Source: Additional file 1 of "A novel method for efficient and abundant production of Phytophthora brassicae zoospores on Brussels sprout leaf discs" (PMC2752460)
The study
The authors work on Phytophthora brassicae, an oomycete pathogen of cabbage-family plants, and test a way of obtaining its zoospores (motile infectious spores released from zoosporangia). Brussels sprout leaves are infected with mycelial plugs, and discs 25 mm across are cut from the lesions and submerged in water in 6-well plates. Plates are kept at 4°C for the first 24 h, then at 18°C. Fresh cold water and incubation at 4°C are then used to try to trigger zoospore release.

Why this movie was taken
It accompanies the still picture of the last step of the procedure, after the cold treatment. The isolate is HH. The grey image appears to be transmitted light; no fluorescent marker or stain is mentioned for this movie. Single view, magnification 40×, no scale bar or clock. The caption gives about 3 s, approximately real time; many of the file's 311 frames are repeats. The paper does not label individual structures in this view.

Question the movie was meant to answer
After the cold treatment, are zoospores present in the water, and what, if anything, do they do?

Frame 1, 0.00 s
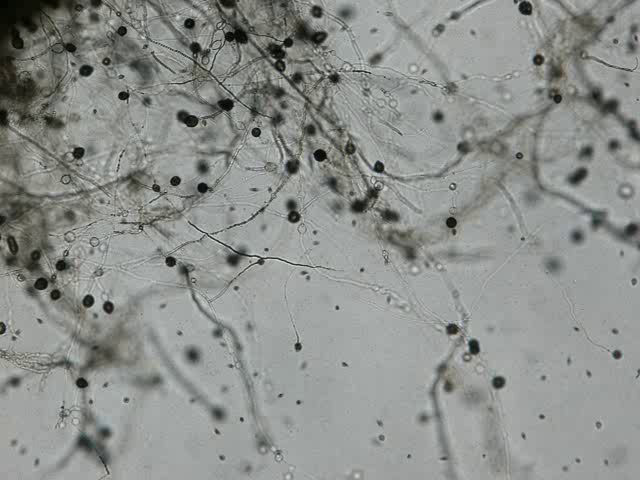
Phytophthora brassicae has grown out of an infected leaf piece, probably the opaque mass at one corner, into the surrounding water. Its branching hyphae carry many round to ovoid bodies, some at the tips of thin stalks, which are probably zoosporangia. The dense ones look dark because their packed cytoplasm scatters and refracts light. Pale, thin-walled outlines of similar size lie among them and may be sporangia that have already emptied, though vacuolated swellings could look alike.

In Phytophthora generally, a sporangium is a multinucleate sac. Chilling makes its cytoplasm cleave into single-nucleus, wall-less zoospores, which leave through an opening at the apex. Each swims with two flagella, using stored energy, until it finds a host surface, sheds or retracts the flagella and builds a cyst wall. The experiment asks whether cold has triggered this release on sporangia raised on leaf tissue.

Smaller dark bodies, many slightly elongated, are scattered singly in the open water. Their dispersal away from the hyphae fits zoospores already released. The size step is modest, though: a typical dense body is only about one and a half times as wide as a free body is long, room for perhaps eight such cells, and one of the long-stalked bodies is barely longer than a free cell. Some dense bodies may therefore be very small sporangia, sexual spores or hyphal swellings. One still frame cannot separate swimmers from cysts or debris, and flagella are not resolved, so movement will be the test.

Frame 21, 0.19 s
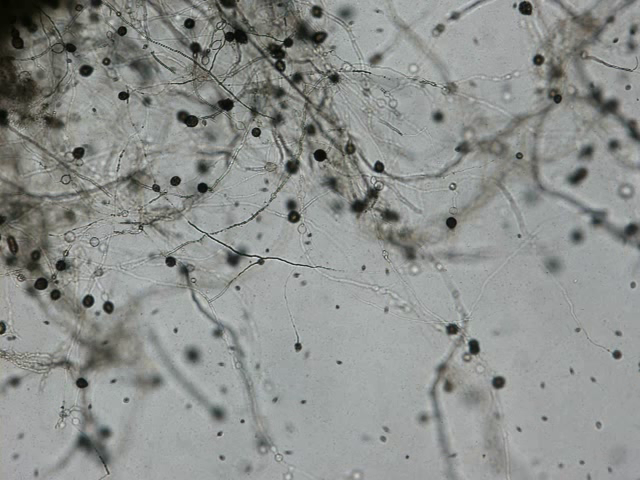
Many of the small free bodies are changing position independently, which supports zoospores already released and swimming. Over about 0.2 s several in the open water shift by roughly a body length, and neighbours head in different directions. The hyphae and even the thin-stalked bodies beside them stay put. A current would carry neighbours together and probably sway those stalks, and Brownian motion should be far too weak for cells this size, so self-propulsion is the best explanation. In Phytophthora parasitica the forward, hair-bearing flagellum is the main source of thrust and also reorients the cell in a turn, while the rear flagellum stops briefly (PMC9068220); here the flagella are not resolved.

Not every small body moves. A few hold their position and could be cysts, debris or zoospores that have paused.

No sporangium visibly discharges, and the dense ones stay full. The swimmers must therefore have left their sporangia before filming began, probably during or after the cold treatment.

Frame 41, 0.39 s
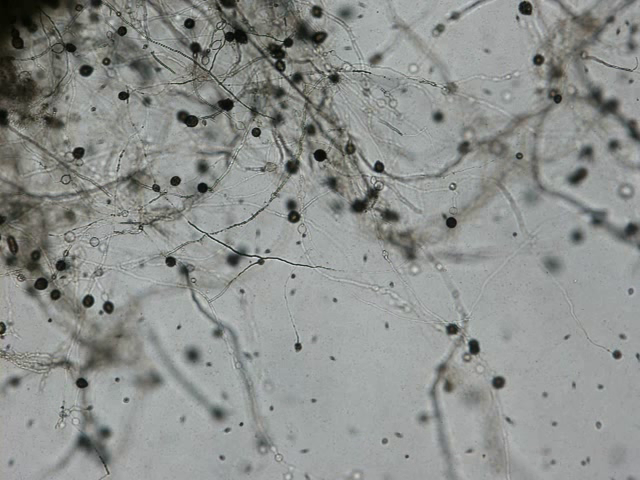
The zoospores keep swimming, and each is following its own path. In the open water around the stalked sporangium, neighbouring cells move apart: one heads outward, another back toward the hyphae and a third nearly at right angles to both. Several cover roughly one to two body lengths in 0.2 s, while a few barely move. If these cells are about 10 µm long, as in other Phytophthora species, that is very roughly 50–100 µm/s, a plausible swimming speed (runs of P. infestans zoospores have been modelled at 114 µm/s from measured tracks, PMC11554144), though there is no scale bar to confirm it. Each probably runs on its own flagellar beat, fuelled by reserves carried from the sporangium.

A blurred zoospore passes beside the stalked sporangium. It could be mistaken for discharge, but it was already in the open water beyond the sporangium in the earlier frames, swims up alongside and then away, and stays out of focus throughout, so it is a visitor at another depth. The sporangium stays dense and unchanged. Some other swimmers also blur or sharpen, which suggests they move up and down through the water as well as sideways. No sporangium visibly empties.

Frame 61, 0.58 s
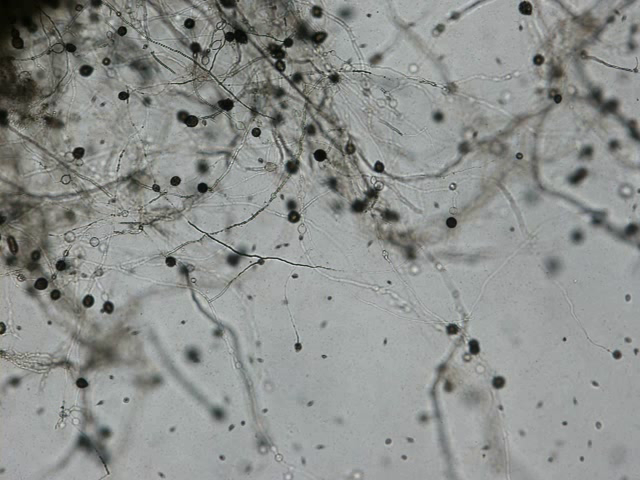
The released zoospores are still swimming independently, and some may be turning on their own axis as they go. In the open water, cells have shifted to new positions along separate headings. A small body beside the upper part of the thin stalk stays almost in place but changes from a nearly round to a more oval outline. Phytophthora zoospores are generally kidney-shaped and rotate as they swim, so this cell has probably turned from an end-on to a side-on view, though a small change in depth could add to the effect.

Some neighbours hold both place and shape, including a small round body near the lower hyphae. These are the better candidates for cysts, but such a short pause cannot rule out a resting swimmer.

Because repeated frames hide when the cells moved within this interval, the earlier speed figure is only a rough average. The sporangia show no discharge, so swimming after release remains the activity we can see.

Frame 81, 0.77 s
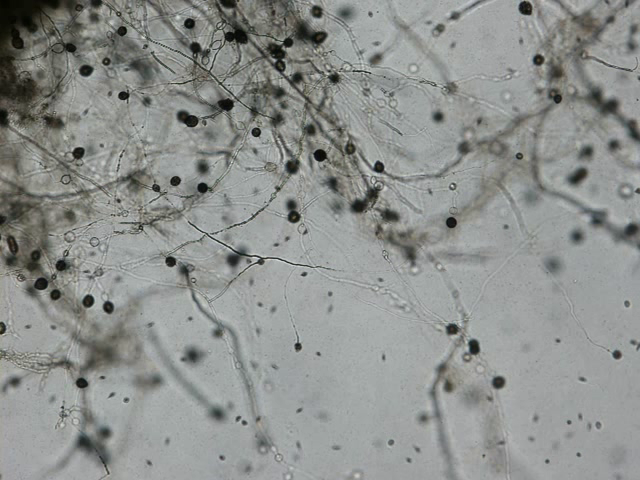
The zoospores are still swimming, and one that seemed to linger has now set off. The cell beside the upper part of the thin stalk, which earlier turned from round to oval, slides away from the stalk by roughly one body length. It is therefore a live swimmer rather than a cyst, and the change in outline was probably a turn before it moved off.

Near the lower hyphae, an elongated zoospore advances toward the small round body while that body again holds both its place and its shape. A current would probably carry both, so the swimmer is driving itself. The round one remains a good cyst candidate, since *Phytophthora* zoospores generally round up and stop when they encyst, but under a second of stillness cannot exclude a resting or dead cell.

Below the central sporangia, two adjacent cells appear to merge briefly and then separate, most likely crossing at slightly different depths. No sporangium visibly discharges.

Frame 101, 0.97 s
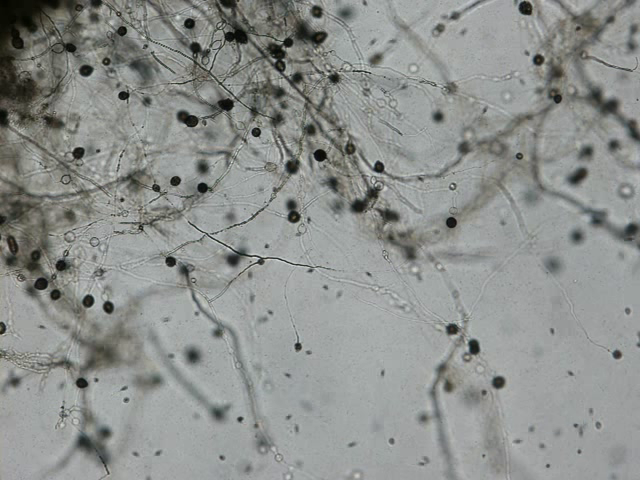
The zoospores keep swimming independently, and one passes the suspected cyst without any visible response from either cell. Near the lower hyphae, the elongated swimmer that was approaching the small round body covers about two body lengths and slips by beside it, while the round body does not shift. The swimmer may have passed at a slightly different depth, so actual contact cannot be assumed. The round cell's continued stillness over almost a second strengthens the case for a cyst, but a dead or resting zoospore remains possible.

Another zoospore draws away from a dense, out-of-focus sporangium that it had overlapped, leaving the sporangium with a cleaner, rounder outline. This resembles release, but the sporangium stays just as dark and no other cells follow. In *Phytophthora* generally, discharge expels many zoospores in quick succession and leaves a pale, empty wall, so a passing swimmer is the better explanation. Nearby, two small cells close together come to overlap, probably a chance crossing.

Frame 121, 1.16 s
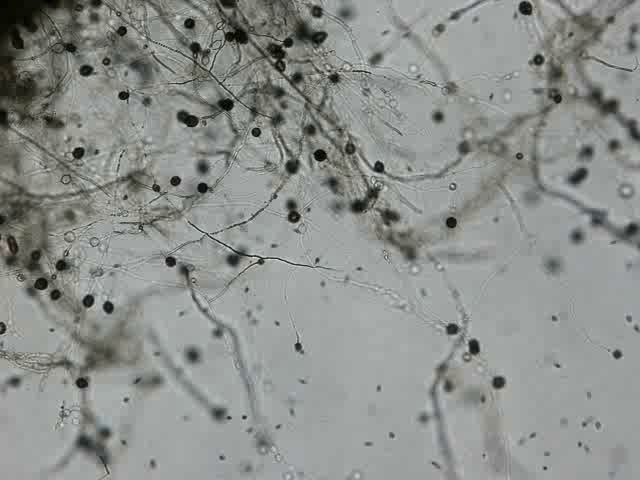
Two zoospores that had overlapped now swim apart, which supports a chance crossing rather than fusion. Near the blurred hyphal tip, what looked like one dark body becomes two touching cells and then a pair separated by roughly two body lengths. One has moved toward the tip while the other has shifted only slightly in the opposite direction, so each seems to be driven by its own flagella. Division is an unlikely alternative, since two cells were already seen coming together.

The suspected cyst again keeps its place and round outline, while the elongated zoospore that passed it appears to have moved on by another one or two body lengths. The round cell's stillness now exceeds a second, but no wall formation is resolved.

A zoospore from the open water beyond the stalked sporangium closes in and now touches or overlaps the sporangium's free end. Seen alone this could pass for a spore coming out, but it is moving inward. The dense sporangia remain full and none discharges. The fainter stalks here reflect lost image detail rather than hyphal breakdown.

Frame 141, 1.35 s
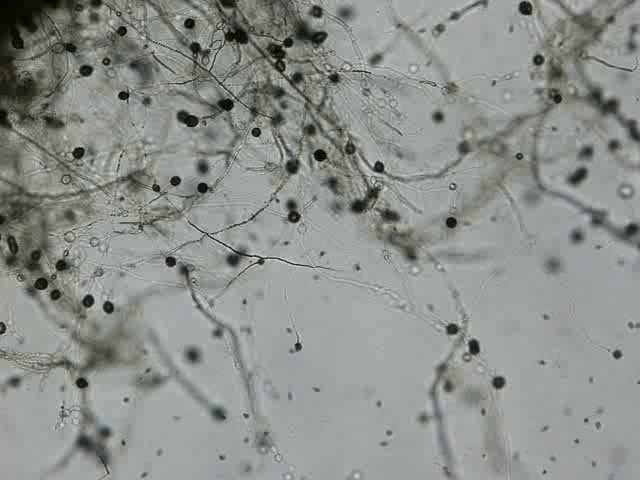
The zoospores keep swimming, and one of the pair that had just separated reaches the blurred hyphal tip. It closes the remaining body length or so until its outline merges with the tip, while its former neighbour barely moves. Attraction or attachment is possible, but the tip lies out of focus, so the cell may simply be passing at another depth.

At the stalked sporangium, the zoospore that had come up to the free end passes across it and comes out on the other side, at about its usual pace. The sporangium stays equally dense, so this cell crossed above or below and was not released. A second zoospore swims in from the water and ends beside the stalk just above the sporangium. Both are visitors.

Farther out, neighbours again scatter along different headings, so self-propulsion continues. Small round bodies near the lower hyphae hold their places, consistent with cysts or resting cells. No sporangium visibly discharges.

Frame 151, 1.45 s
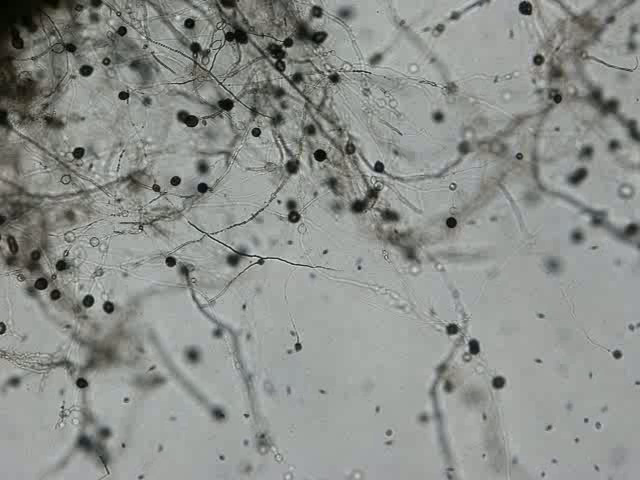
The zoospore that arrived beside the stalk keeps moving rather than settling: it slides along the stalk toward the sporangium by about half a body length. A second, fainter body lies at the sporangium's flank and edges slightly outward. That could suggest release, but it is the zoospore that came in from the opposite side and crossed the free end moments earlier, and the sporangium keeps its dense contents and size.

In the open water below, neighbouring zoospores move about a body length in separate directions, some outward from the hyphae and others along them. One changes from a compact to an elongated outline as it moves, probably turning its kidney-shaped body side-on. Nearly all this displacement falls late in the interval, but repeated frames make that a poor guide to true bursts of swimming.

The round cyst candidate stays still among these swimmers, now for nearly 1.5 s, though a resting cell remains possible. No sporangium visibly discharges.

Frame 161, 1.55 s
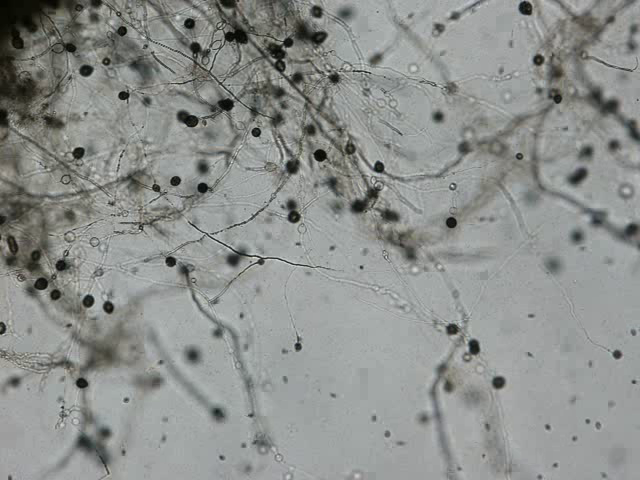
Two zoospores are passing the stalked sporangium on separate courses, and neither comes from it. The faint body on its flank, which had crossed the free end from the far side, swims on outward by more than half a body length, while the sporangium stays dense and unchanged in size. *Phytophthora* sporangia generally discharge from the apex, which should lie opposite the stalk, and many zoospores follow one another out; nothing like that is seen. The other visitor has not stayed beside the stalk: it moves about a body length and now overlaps the junction of stalk and sporangium, so it is probably crossing at another depth.

Other zoospores keep separate headings. One between the stalk and the thick hypha advances about a body length roughly alongside that hypha, while another near the blurred mycelial tuft moves off and looks more compact, probably turning. Small round bodies near the lower hyphae remain in place, still consistent with cysts or resting cells.

The thin stalks are distinct again, confirming that their earlier fading was lost image detail. No sporangium visibly discharges.

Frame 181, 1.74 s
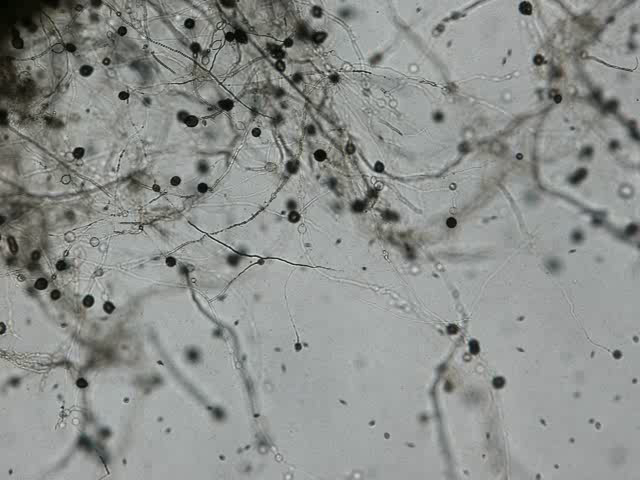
The zoospores keep swimming, and both visitors now pull away from the stalked sporangium. The one that overlapped the junction of stalk and sporangium comes out on the far side, having crossed it, so this was a pass rather than attachment, and the sporangium stays dense. At the blurred hyphal tip a cell likewise emerges on the side opposite the one where a zoospore ran into it at 1.35 s. It is most likely the same zoospore, which was neither caught nor drawn in by the hypha.

Beside the thick lower hypha, a zoospore changes from a soft oval to a slender outline, then looks compact again as it advances by about a body length. It is probably rolling and turning its kidney-shaped body while swimming, though sharper image detail late in the interval adds to the change.

At the edge of the leaf-side mycelium, one dense sporangium gains a small pointed projection late in the interval. This could be an emerging spore, but the sporangium has not paled or shrunk and no stream of cells follows, so a zoospore overlapping its rim is more likely. A small cell had slipped out of sight at the opposite rim by 0.77 s.

The round body near the lower hyphae still has not moved, so it remains a candidate cyst or resting cell.

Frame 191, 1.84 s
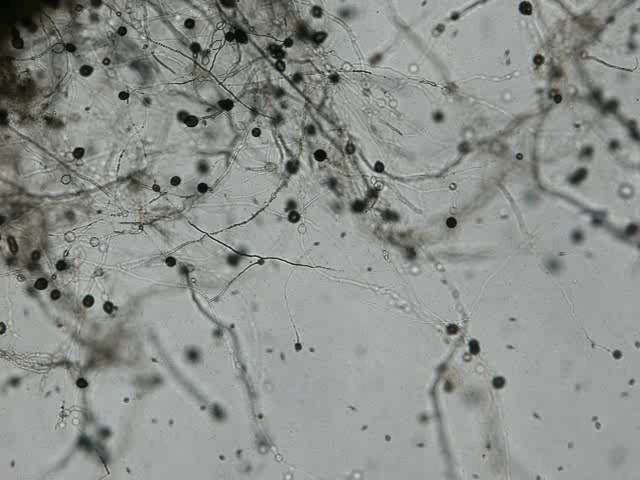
The zoospores keep swimming under their own power, and those around the stalked sporangium now spread in three directions. The cell on its flank moves about a body length farther away. Below, one zoospore heads toward the thick hypha, while its neighbour swims nearly at right angles, up toward the sporangium, by about one and a half body lengths. A current would not split such close neighbours, and the sporangium stays fixed and dense.

At the thick hypha, one zoospore swims in until it meets or overlaps the hyphal edge, and another farther down turns from a flat oval to a nearly round outline as it shifts sideways. Both probably rotate to an end-on view; rounding up to encyst seems unlikely because they are still moving. The lower one is the former neighbour of the cell that reached the blurred hyphal tip, so it too has come in from the water.

On the other side of that hypha, the zoospore that has crossed the blurred hyphal tip now stands clear of it. Its arrival on the opposite side was seen earlier, so this is a passing swimmer and not release.

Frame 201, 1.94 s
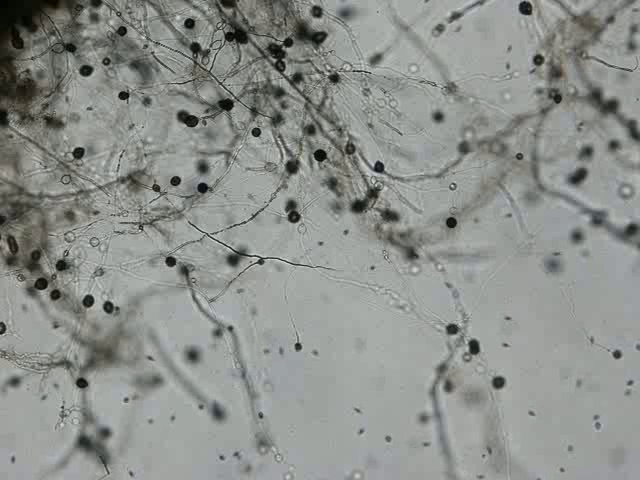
The zoospores keep swimming on separate headings, and one that had been beside a dense sporangium at the leaf-side mycelium now stands slightly clear of it. What was a bump on the rim becomes a distinct small body with a narrow gap. The sporangium neither pales nor shrinks and no other cells follow, which again favours a visitor over discharge.

On the thick lower hypha, the zoospore at the edge shifts a little and now overlaps the hyphal outline. It may be touching the wall or only crossing above or below; attachment cannot be judged over 0.1 s. The round cyst candidate farther down still holds its place.

In the open water, displacements are mostly below one body length, and two neighbours move in different directions, one sideways and the other toward the free water. The shorter steps fit the shorter interval and do not show that the cells are tiring.

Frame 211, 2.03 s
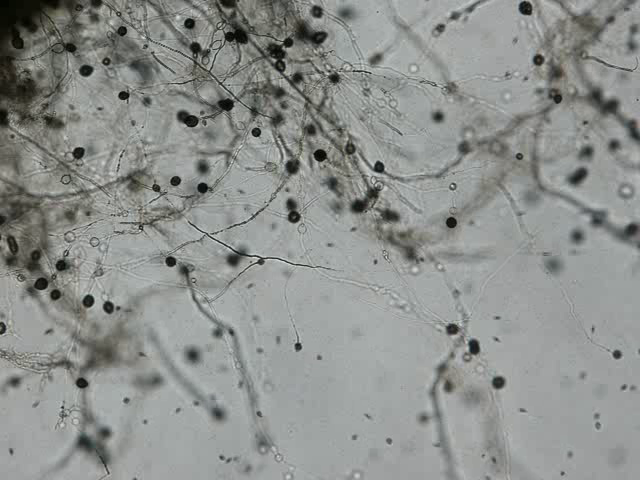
The zoospores keep swimming, and the one overlapping the thick lower hypha has not settled there. It slips a little farther along the hyphal edge and changes from nearly round to a tilted oval, probably turning its kidney-shaped body side-on. A cell that had attached and begun encysting would be expected to stay put and round up, so a passing or exploring swimmer is more likely.

Near the blurred hyphal tip, the zoospore that had crossed the tip moves most of a body length farther away on the far side. It kept going after meeting the hypha, so nothing here suggests lasting attraction.

In the open water, two close neighbours swim in nearly opposite directions, which a current could not produce, while a rounder cell beside them barely moves. That contrast fits a mixture of active swimmers and resting or encysted cells.

The visitor beside the leaf-side sporangium stays slightly clear of it. No other cells follow, and none of the dense sporangia visibly discharges.

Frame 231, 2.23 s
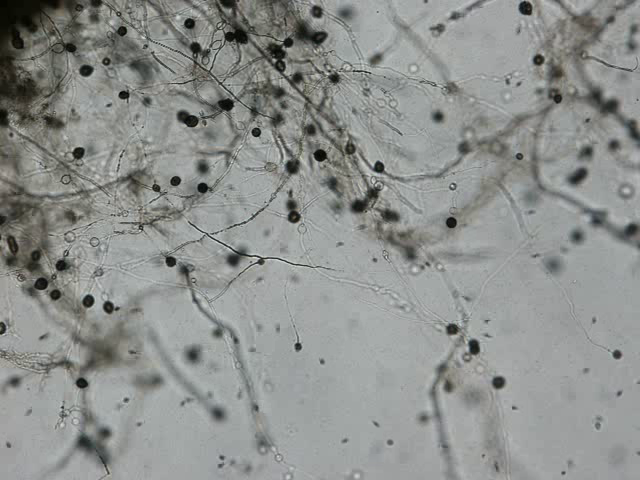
Two zoospores now travel in opposite directions along the same thick lower hypha, so neither appears to be carried by flow or fixed to the wall. The one that swam in from the water to the hypha's bend slides along it by about a body length, away from the leaf side. The other, farther down, which had come in across the hypha and turned there, advances a similar distance toward the leaf side. The hypha stays put, and a current or transport inside it would be unlikely to give this pattern. They may be following the surface, but crossing just above or below it would look the same. Such a run broken by a turn is normal: P. parasitica zoospores swim in straight runs separated by short stops in which they turn (PMC9068220).

In the free water, two cells that lay just apart come to overlap, most likely another chance crossing, while a rounder one nearby barely moves.

The small body beside the leaf-side sporangium hardly shifts. It moved out from the rim a moment ago, so it is probably a slow or turning zoospore rather than a cyst. A fainter body beyond it drifts outward. That could suggest release, but this cell came past from the other side of the sporangium, which stays dense.

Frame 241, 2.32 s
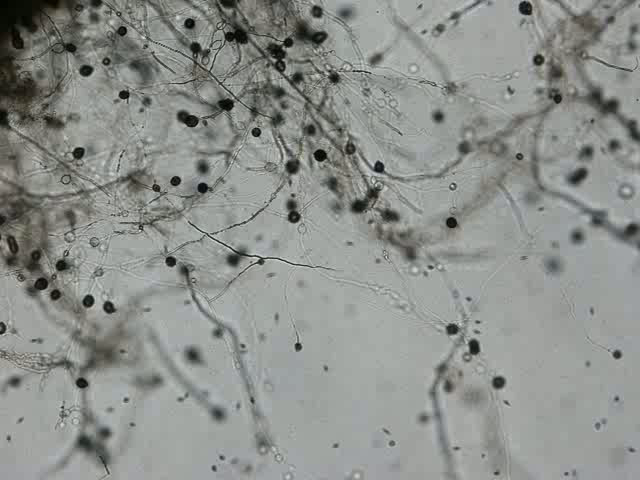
The zoospores keep swimming, and the one that had been sliding along the bend of the thick lower hypha now leaves it. It moves roughly a body length outward and sits just clear of the hyphal edge, which shows it is neither attached to the wall nor material carried inside. The other swimmer continues toward the leaf side along the same hypha. These separate paths fit cells passing or briefly exploring a surface, and give no sign that the parent mycelium holds them.

The small body beside the leaf-side sporangium shifts back until it meets the rim, as a zoospore that has turned would. Moving inward also argues against release, and the sporangium stays dense. The fainter body beyond it swims farther out.

In the free water, an elongated swimmer advances by more than a body length while its rounder neighbour moves only a fraction of one. The round cell is not a cyst, because it has been wandering slowly since the start of the movie; it is probably a slow or circling zoospore. No sporangium visibly discharges.

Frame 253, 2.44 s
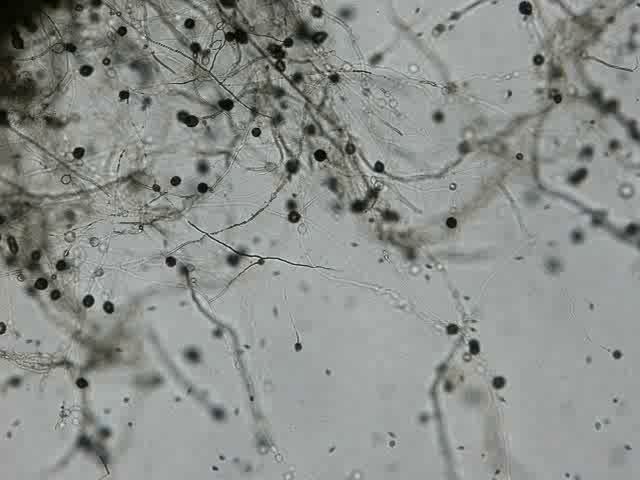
The zoospores keep swimming, and the one that left the bend of the thick lower hypha keeps edging outward, so that contact, if there was any, was brief. It gains only about half a body length, but its outline changes from a plump oval to a slender one lying across its path. It is probably rolling its kidney-shaped body, although the image sharpens at the same time. The other swimmer on that hypha barely advances and looks rounder. It could be slowing or turning end-on, and this is too short a time to call it encystment.

Beside the thin stalk, a zoospore moves about a body length toward the mycelium, while one in the open water beyond the stalked sporangium heads away from it. These opposite headings again argue against a current. Farther out, the elongated swimmer closes in on its rounder neighbour, which scarcely moves in this short step; its slow wandering before this makes it a sluggish or turning zoospore rather than a cyst. No sporangium visibly discharges.

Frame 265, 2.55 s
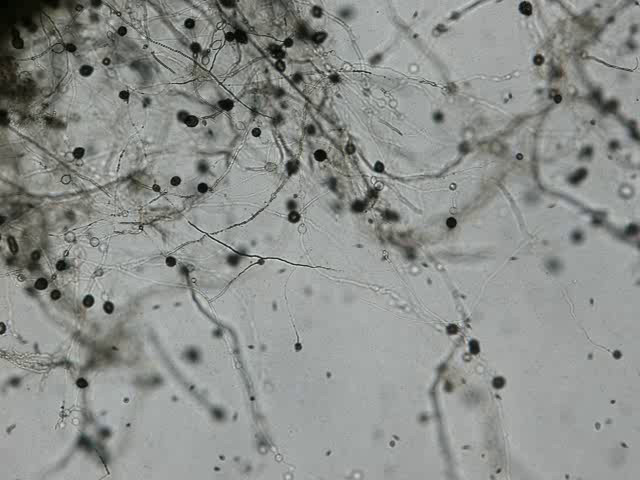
The zoospores keep swimming, and the one that left the bend of the thick lower hypha moves about another half body length into the water, so it was only passing. The rounder cell farther down the same hypha scarcely shifts again. That fits a pause or early encystment, though no cyst wall is resolved. In P. parasitica a stop for turning lasts about 0.4 s on average (PMC9068220), so a pause this short is unremarkable. Nearer the thin stalk, one zoospore moves most of a body length toward the stalk's upper end and another heads toward the mycelium. In the free water the elongated swimmer edges past its slow, rounder neighbour, and neither visibly reacts.

The stalk of the dense body can now be followed back toward the mycelium as finer detail returns, which supports a small sporangium on a hyphal stalk. The body is barely longer than a zoospore, so a small swelling cannot be excluded. A pale, thin-walled sphere also seems to sit on a fine thread. It could be an emptied sporangium, but it is smaller than the dense one beside it, so a vacuolated swelling or germinated cyst remains possible. No sporangium visibly discharges.

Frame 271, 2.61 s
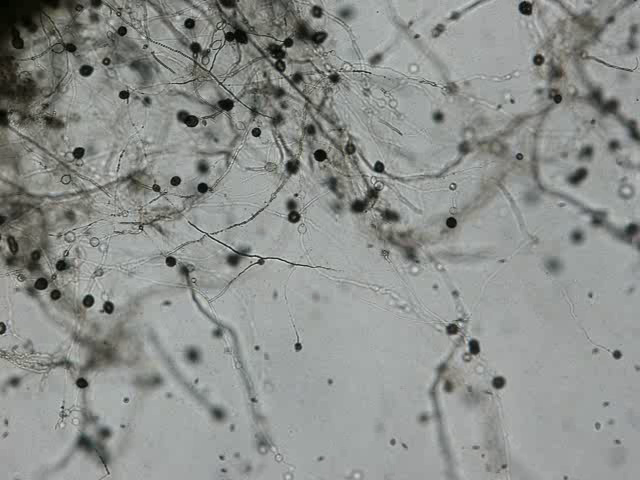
The zoospores keep swimming on their own headings, and the elongated one now leaves its rounder neighbour behind. It ends more than a body length away, while the round cell shifts only slightly, so the two have not stuck together. The round cell has been wandering slowly, which suits a sluggish or circling zoospore better than a cyst.

Between the thick lower hypha and the leaf-side mycelium, two zoospores that were swimming toward each other meet and overlap, so that they look like one dark oval body.

Around the stalked sporangium, one zoospore swims about one and a half body lengths alongside the thin stalk toward the mycelium, while another in the open water moves about one the opposite way. Such opposed paths again point to self-propulsion. These steps are large for 0.06 s, but repeated frames blur the timing, so they do not show acceleration.

The cell on the thick lower hypha stays in place but changes from nearly round to irregular. It is more likely turning while paused than rounding into a cyst, which weakens my early-encystment suggestion. The stalked sporangium stays dense, and no sporangium visibly discharges.

